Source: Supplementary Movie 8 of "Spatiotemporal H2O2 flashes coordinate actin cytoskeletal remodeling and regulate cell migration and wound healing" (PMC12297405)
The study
The authors ask what DUOX2, a calcium-activated enzyme that makes H2O2, does in the actin cytoskeleton, cell migration and closure of wounds in cultured human cells.

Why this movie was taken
It is part of the scratch-wound experiments. A confluent monolayer of BxPC3 pancreatic cells with their normal DUOX1 and DUOX2 (DUOX1/2 WT) was scratched with a pipette tip on the microscope. The cells express HyPer7-MEM, a membrane-targeted H2O2 sensor. Colours show the 488/405 nm ratio as a heatmap: blue low, red high (more oxidised sensor). Spinning disk confocal, 37 °C. One panel; two separate recordings follow each other: about 3 h after scratching at 30 s intervals, then about 9 h at 3 min intervals (last printed clock 8 h 57 min). The opening frame shown has no clock. Scale bar 10 µm in the movie legend; stills from this assay are given as 100 µm, so scale is uncertain.

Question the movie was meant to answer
Does the H2O2 signal in the monolayer change after scratching, when and where, and how does the edge of the cell sheet move meanwhile?

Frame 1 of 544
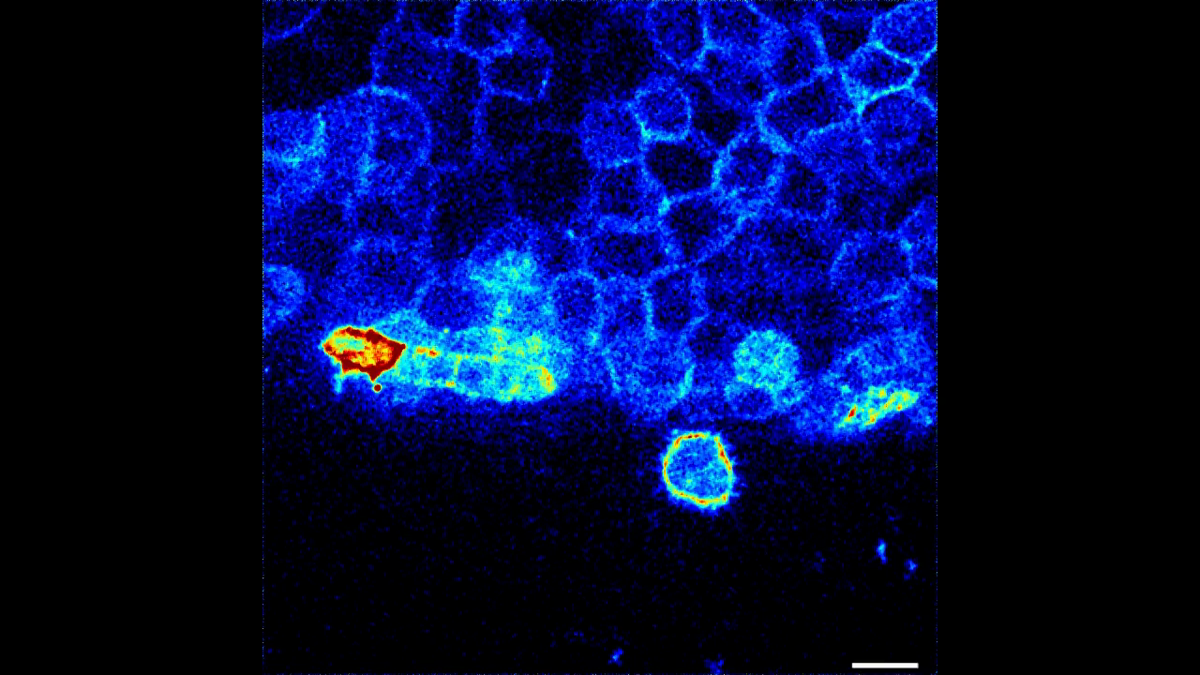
This BxPC3 sheet is an epithelium with a free edge: polygonal cells packed against their neighbours on one side, bare substrate on the other. DUOX2 is known to sit in membranes, where calcium binding to its EF-hands lets it pass electrons from NADPH to oxygen, producing H2O2 on the outer face. Some of that H2O2 re-enters cells and oxidises HyPer7-MEM; cellular reductants, chiefly thioredoxin, reverse this, so the ratio reports a balance of production and removal at the membrane. Wounding generally raises calcium and releases ATP, which could activate DUOX. The experiment asks whether H2O2 rises, where, and how the edge then moves.

The open border suggests the scratch has already been made, though without a clock I cannot time it. Deeper cells hold their sensor largely reduced, with low ratios along their contacts. Oxidation is patchy at the margin: a group of edge cells is moderately raised, and one angular, shrunken cell with a small detached bleb is extreme, probably scratch-damaged. A rounded cell lying in the gap, probably dislodged, has an oxidised rim. The unevenness could reflect DUOX activity, injury or failing reductant supply; one frame, without a pre-wound baseline, cannot separate these or show migration.

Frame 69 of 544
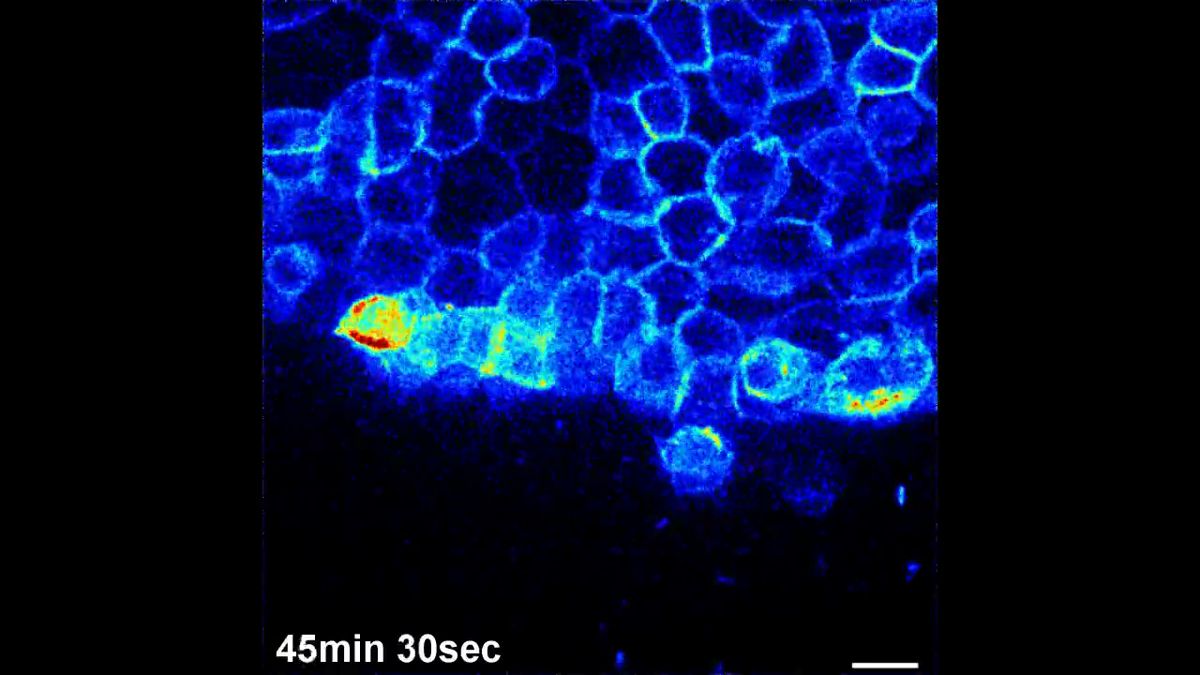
The margin holds its oxidised state for 45 minutes rather than giving one brief pulse. Thioredoxin usually reduces HyPer7 within minutes, so these edge cells probably keep receiving H2O2, from DUOX or another source, or have weak reducing capacity. In the edge cell at the far right, oxidation stays concentrated at the gap-facing border. Deeper contacts rise only modestly and in patches, partly through sharper focus, and no oxidation wave crosses the sheet.

The most oxidised cell loses its angular outline and its bleb, rounds up, and its interior ratio falls while part of its rim stays high. That suggests partial recovery rather than terminal damage. The isolated cell loses most of its rim oxidation, largely by 15 to 22 minutes, keeping only a patch facing the sheet; as its outline softens it may be settling or spreading.

Instead of closing, the sheet begins to recoil. It is nearly still for the first quarter of an hour, then the margin and the rows behind it draw back together, by up to about a third of a cell width on the left and hardly at all on the right, probably under actomyosin tension. A faint, low-ratio body appears beyond the right edge by 4 min 30 s, perhaps a protrusion or a loose cell.

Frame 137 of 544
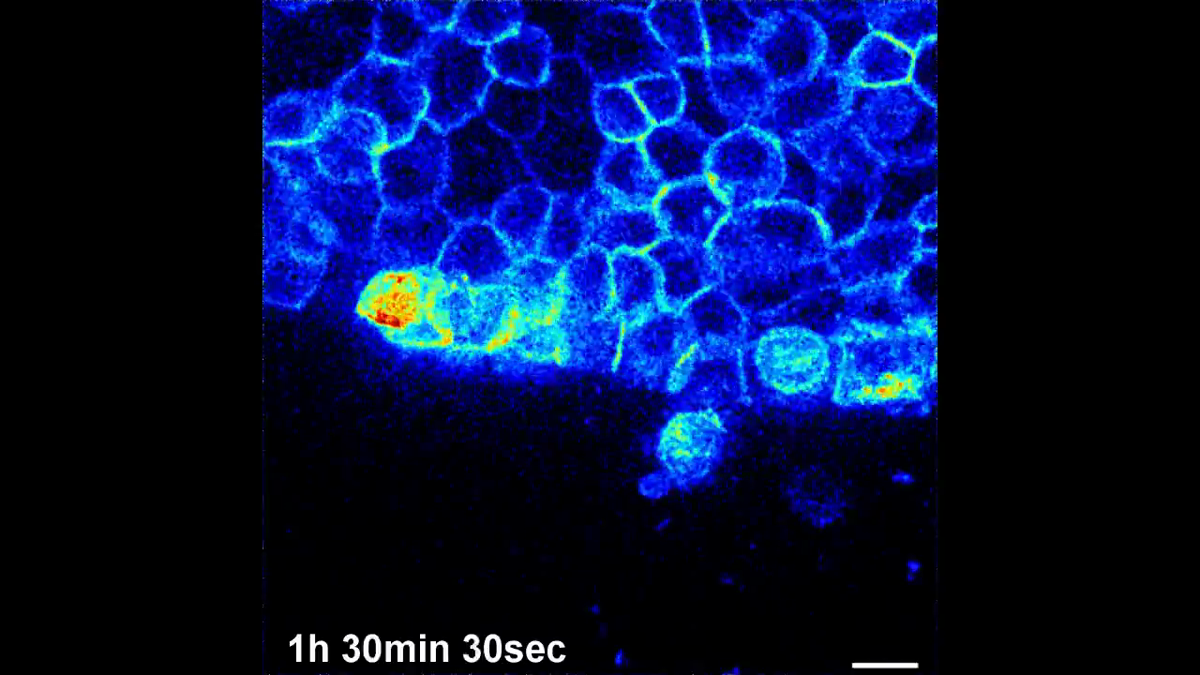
The wound margin is still retracting rather than closing. The edge draws back by roughly a third of a cell width and deeper rows shift the same way, while debris in the gap stays put, so this is tissue movement, not stage drift. Actomyosin tension is the likely cause. The oxidised edge cells gain a smoother, continuous gap-facing border with high-ratio vertices from about 1 h 15 min; it resembles a contractile cable, but actin is not labelled. The low-ratio left flank instead spreads modestly, so advance does not track the strongest oxidation here.

HyPer7 oxidation persists at the margin for 90 minutes. The most oxidised cell loses much of its rim crescent late while its interior climbs again, arguing against the steady recovery I suggested.

The isolated cell also re-oxidises and pushes out a bleb from about 1 h 15 min, so it is not settling; stress or cortical failure is likelier. The faint body beyond the right edge stays separate, favouring a loose cell.

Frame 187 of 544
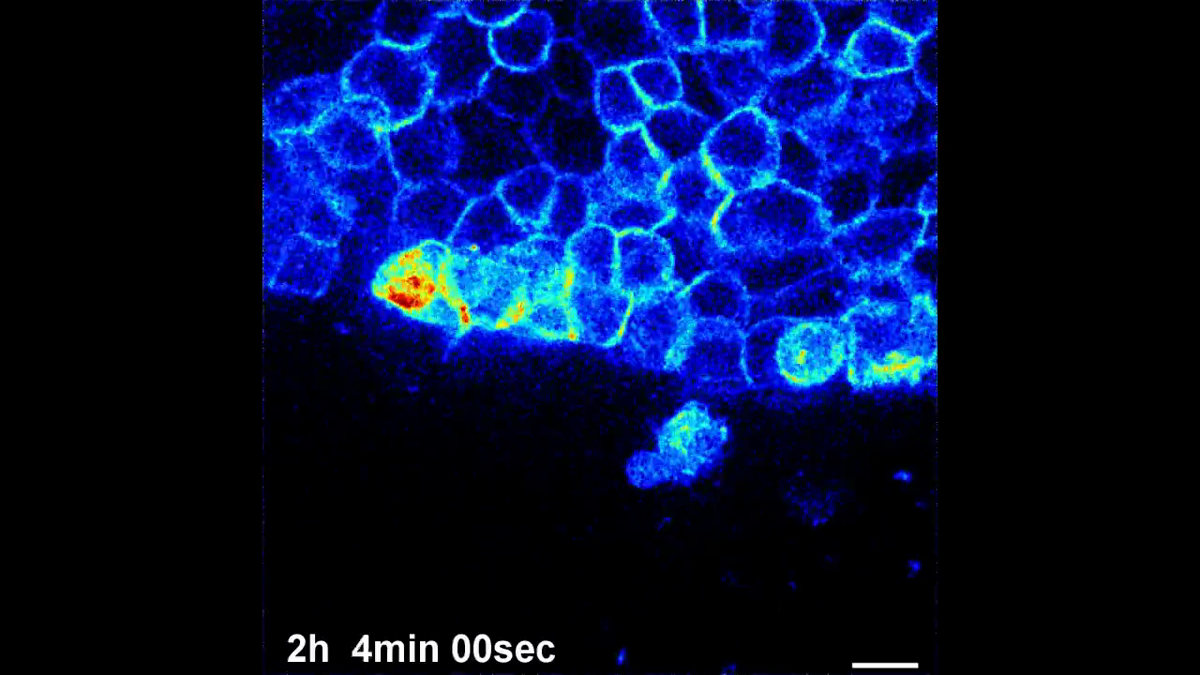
The sheet is still recoiling more than two hours in: the margin and the rows behind it move together by about another third of a cell width, while debris in the gap stays put. The low-ratio left flank now draws back too, so its earlier spreading was not lasting advance.

HyPer7 oxidation stays confined to much the same edge cells. Within them it sharpens where lateral contacts meet the free border, beginning about 1 h 42 min beside the most oxidised cell. These vertices probably carry high tension, but locally sustained H2O2 or stacked membrane could also explain the signal. A fine spike emerges from one vertex only at 2 h 4 min, possibly a first protrusion or a retraction fibre. The rounded edge cell gains a central spot and oxidised lower rim; deeper contacts change individually, without a wave.

The isolated cell's bleb enlarges. Blebs usually retract within minutes, so this one's persistence supports failed cortical repair, though death is unproven.

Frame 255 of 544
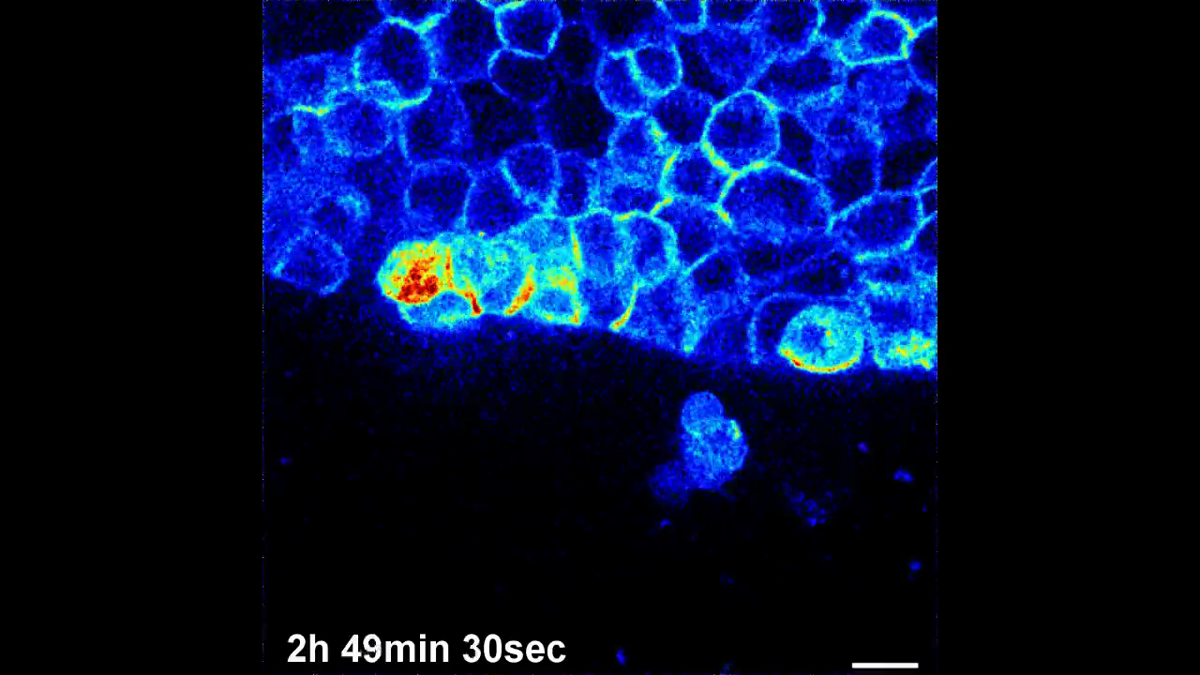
The sheet is still recoiling, and at an undiminished pace: the margin and deeper rows shift back together by about a quarter to a third of a cell width in 45 minutes, so the tension driving it has not visibly relaxed. HyPer7 oxidation meanwhile sharpens at gap-facing membranes. The most oxidised cell re-oxidises, its strongly oxidised area roughly doubling, so the loss of its rim was not recovery. The rounded edge cell widens, and by 2 h 26 min its lower rim forms a continuous oxidised crescent, strongest at one corner by the end. This polarity suggests locally sustained H2O2, although membrane curvature or folding could contribute. Lateral contacts beside the most oxidised cell also intensify near the free border, without an inward wave.

Beneath that cell, a less oxidised lobe appears around 2 h 19–26 min and gains a clear rim. It persists, so it may be spreading lamella from that cell or a neighbour, but a large bleb remains possible. It is local protrusion at most, not closure.

The isolated cell grows a second, sheet-facing bleb as its first fades and its body ratio falls. That turnover weakens my inference of failed cortical repair, though rotation or focus could contribute.

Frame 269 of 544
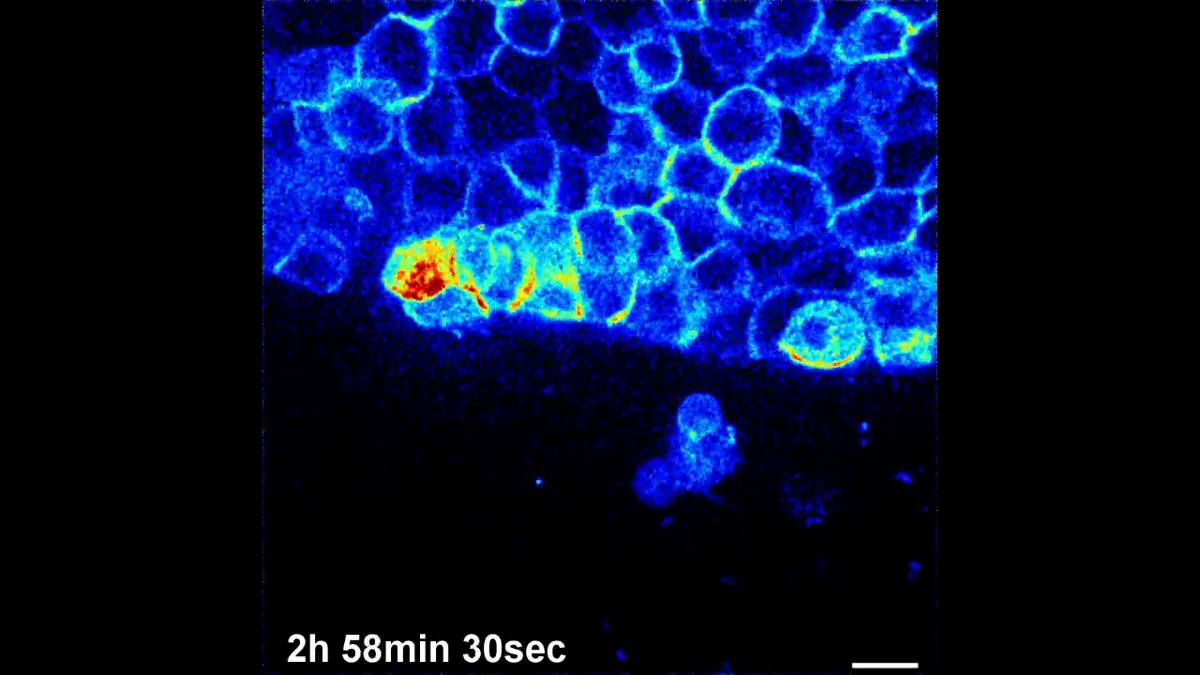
Nearly three hours into this recording, the sheet still shows no net closure. The margin draws back by less than a tenth of a cell width in nine minutes while debris in the gap stays put; this is the same pace as over the previous two hours, so the pull on the sheet is being maintained rather than dying away. HyPer7-MEM oxidation keeps its spatial pattern: the most oxidised cell, the lateral contacts near the free border and the gap-facing crescent of the rounded edge cell all persist. Since the sensor is reversible, this suggests a lasting local imbalance between H2O2 supply and reduction, though DUOX's share cannot be isolated here. The lobe beneath the most oxidised cell moves with it without extending, so it is not driving the margin forward.

The isolated cell's lower, first bleb becomes rounder and clearer again, while a faint membrane boundary appears at the base of its sheet-facing bleb from about 2 h 54 min. The earlier fading was therefore probably partly focus or rotation, which weakens my case for bleb turnover; both blebs now persist, again suggesting poor cortical repair.

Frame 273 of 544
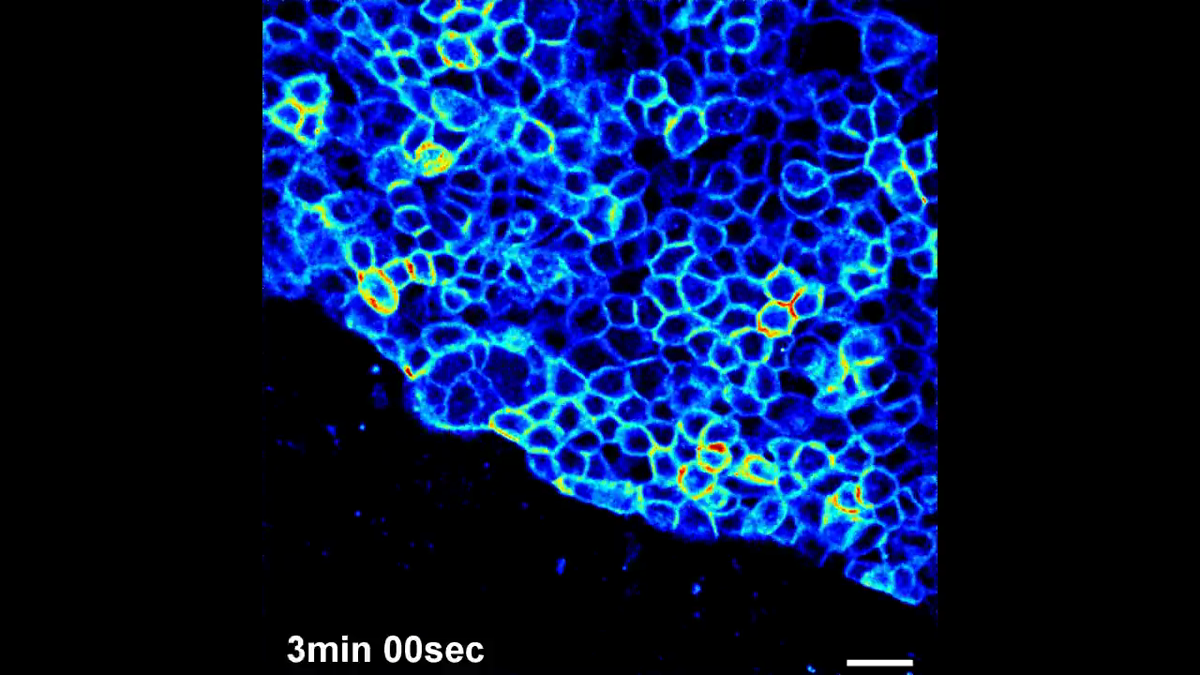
A different stretch of BxPC3 sheet is now in view as the second recording begins, so its margin and oxidised cells cannot be read as later stages of those in the first. That first sheet ended unclosed, its oxidised edge cells still oxidised. Typical cells now span half as much of the view, so this field probably covers more tissue.

Here HyPer7 oxidation is not a wound-edge property alone. The margin carries moderate ratios with a few hot contacts, but some of the strongest signals lie in small clusters one to several rows behind it, and one surrounds a three-cell junction much deeper. Single cells or small neighbour groups probably differ in H2O2 supply or reducing capacity, through uneven DUOX activity, crowding or stress; without a pre-scratch baseline, wounding cannot be credited. Stacked membrane also remains possible at bright contacts: in principle a ratio cancels membrane amount, but in the study's own single-cell HyPer7-MEM recording the displayed ratio closely follows sensor brightness.

A few edge cells lie stretched along the smooth border, consistent with tension along it. One frame cannot show whether this edge retracts or advances.

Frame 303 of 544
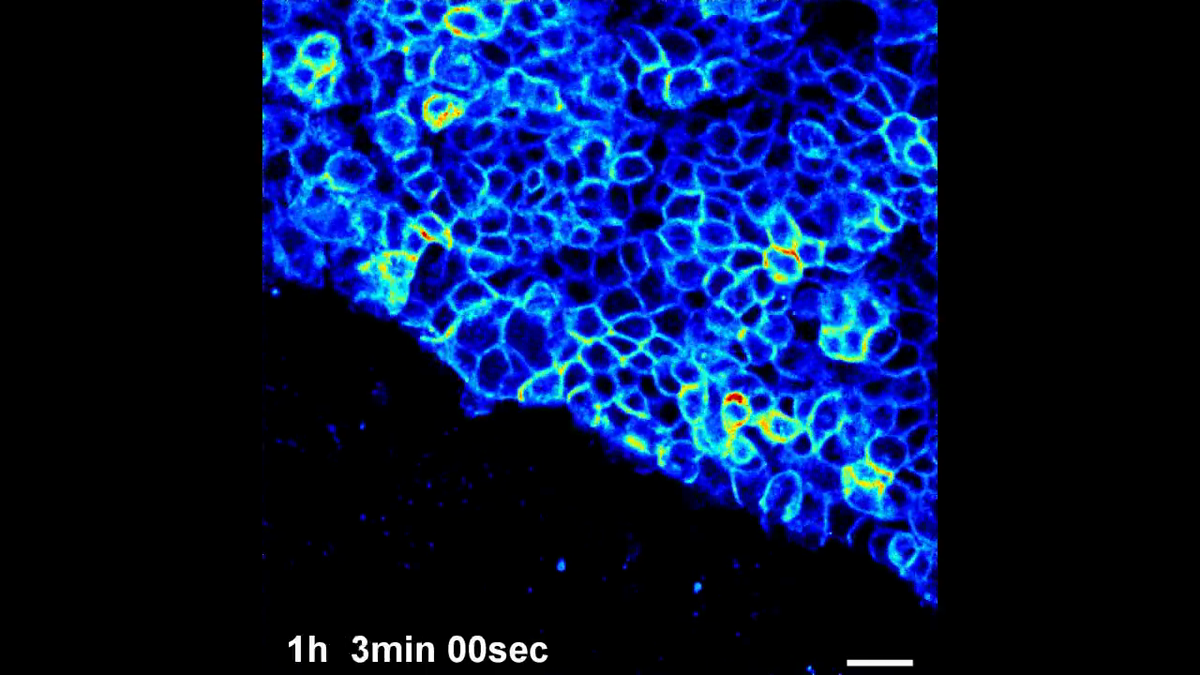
This sheet recoils too. In an hour the central margin draws back by about two ordinary cell widths, slowly until roughly 21 min and then faster, while debris in the gap stays put. Rows several cells behind the centre move about as far, and on both flanks they move further than the edge. The pull therefore probably comes from deeper tissue under actomyosin tension, with the front lagging behind it.

Edge cells nevertheless try to advance. A group of large, low-ratio cells puts out a thin lamella by 12 min, ruffles and loses most of it by 36–39 min, then spreads it along its whole free side by 51 min; only a small remnant is left at 1 h 3 min. Rac- and Arp2/3-driven actin growth usually builds such sheets, and weak adhesion or tension probably collapsed this one. The widest protrusion shows little HyPer7 oxidation, though its thin, dim membrane makes the ratio less certain.

Oxidation stays mosaic without an inward wave: the deeper three-cell junction and near-edge cluster persist, while a hot margin contact fades. The stretched border cells shorten and the edge becomes ragged, weakening my case for a lasting taut border.

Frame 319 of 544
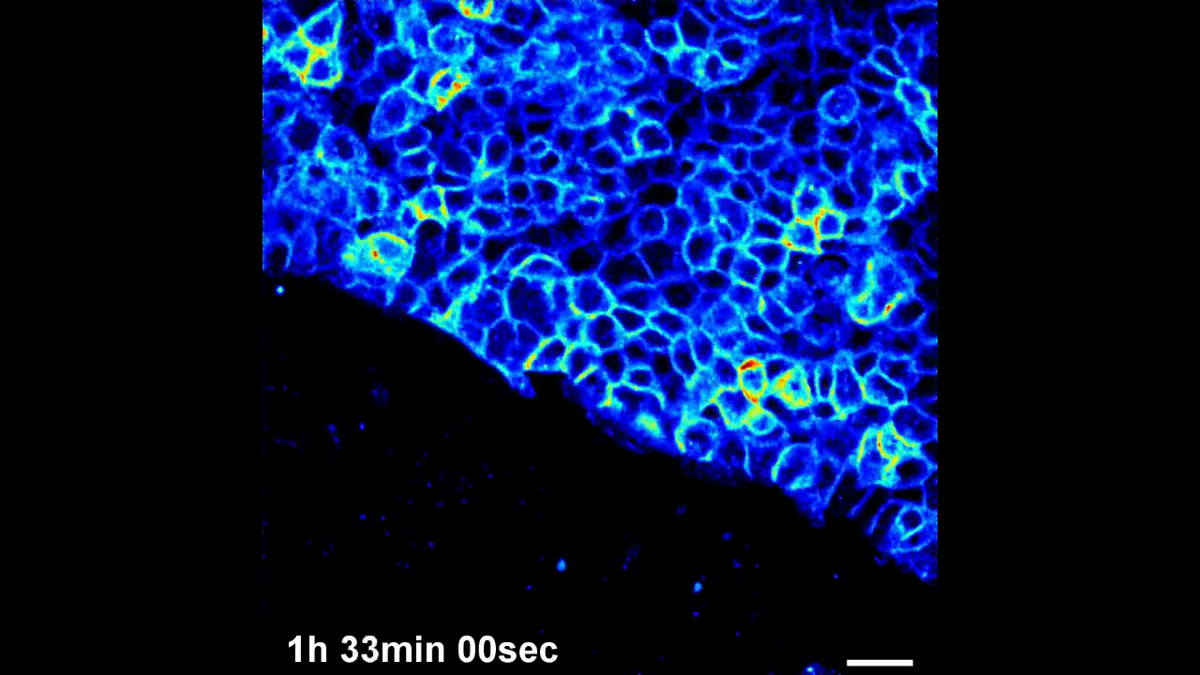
The edge cells are cycling between protrusion and retraction while the tissue carries them away from the gap. The same large, low-ratio cells rebuild a ragged lamella by 1 h 9 min and spread it widely by 1 h 18–24 min, then lose most of it by 1 h 27–30 min. By 1 h 33 min they have a smooth, taut-looking border ending in a small point. Probably their actin engine works but adhesion cannot hold the new membrane against tension.

The central margin draws back another two-thirds or so of a cell width. Rows well behind the edge again move at least as far as the edge itself, in the right half too: the sheet slides almost as a unit, probably pulled partly from deeper tissue.

HyPer7-MEM oxidation travels with particular cells: the near-edge cap and deeper junction persist as they move. This favours a cell-held redox imbalance over a fixed wound-edge gradient. The protruding group stays mostly low, apart from one flanking contact, which dims while the lamella is spread and brightens again as it withdraws.

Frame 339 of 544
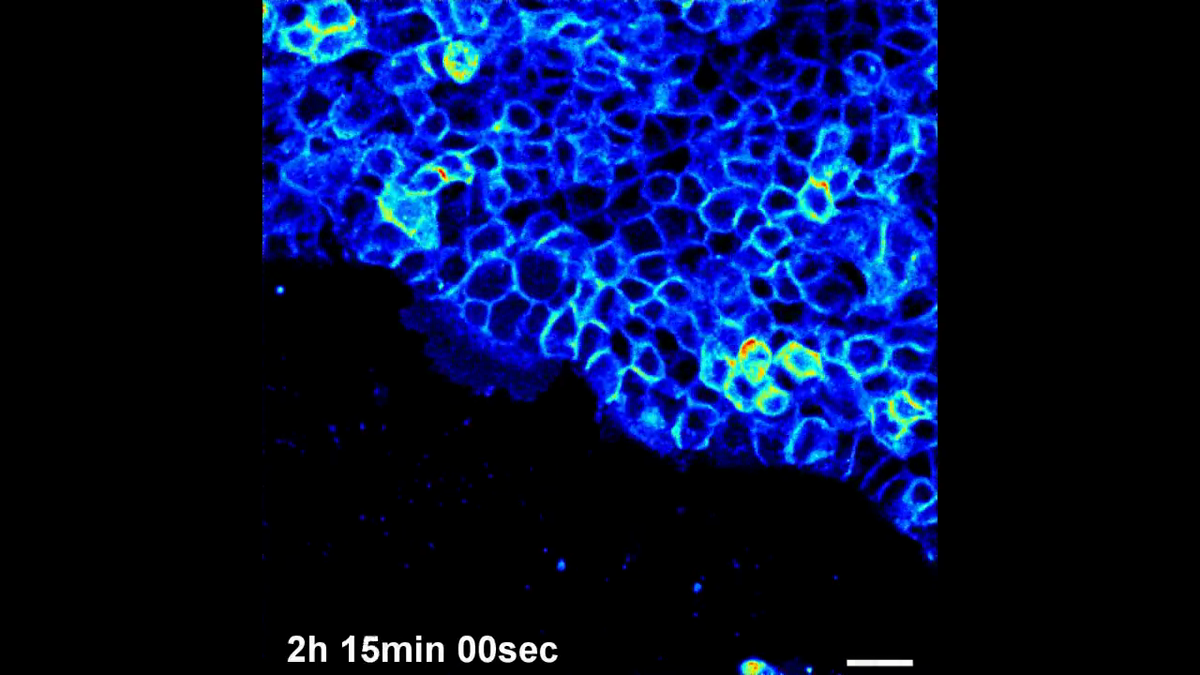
The protruding edge cells build and lose another lamella, then build a wider one, while the sheet behind them still slides away from the gap. The same large, low-ratio cells push out a small tongue at 1 h 39 min and spread it into a broad sheet by 1 h 48–54 min. It is withdrawn again by 2 h 3 min, leaving a taut border with a few short spikes, then re-expands to its widest at 2 h 15 min. Its front now lies up to about a cell width beyond the 1 h 33 min border. Each rebuilding reaches further than the last, so the protrusive drive may be growing, but adhesion still fails to hold the membrane through a cycle or to transmit enough traction to pull the cell bodies, which drift back by nearly a cell width. Flanking margins retract too.

HyPer7-MEM oxidation does not rise with protrusion. The hot contact flanking this group stays visible around the 2 h 3 min withdrawal and cools as the next lamella spreads, while the near-edge cap persists and the deeper junction narrows mainly to one hot contact. A curved oxidised rim in a cell farther right also fades. H2O2 supply and reduction therefore seem to shift cell by cell, without a wound-wide change; this cannot exclude H2O2 signalling below the sensor's visible range.

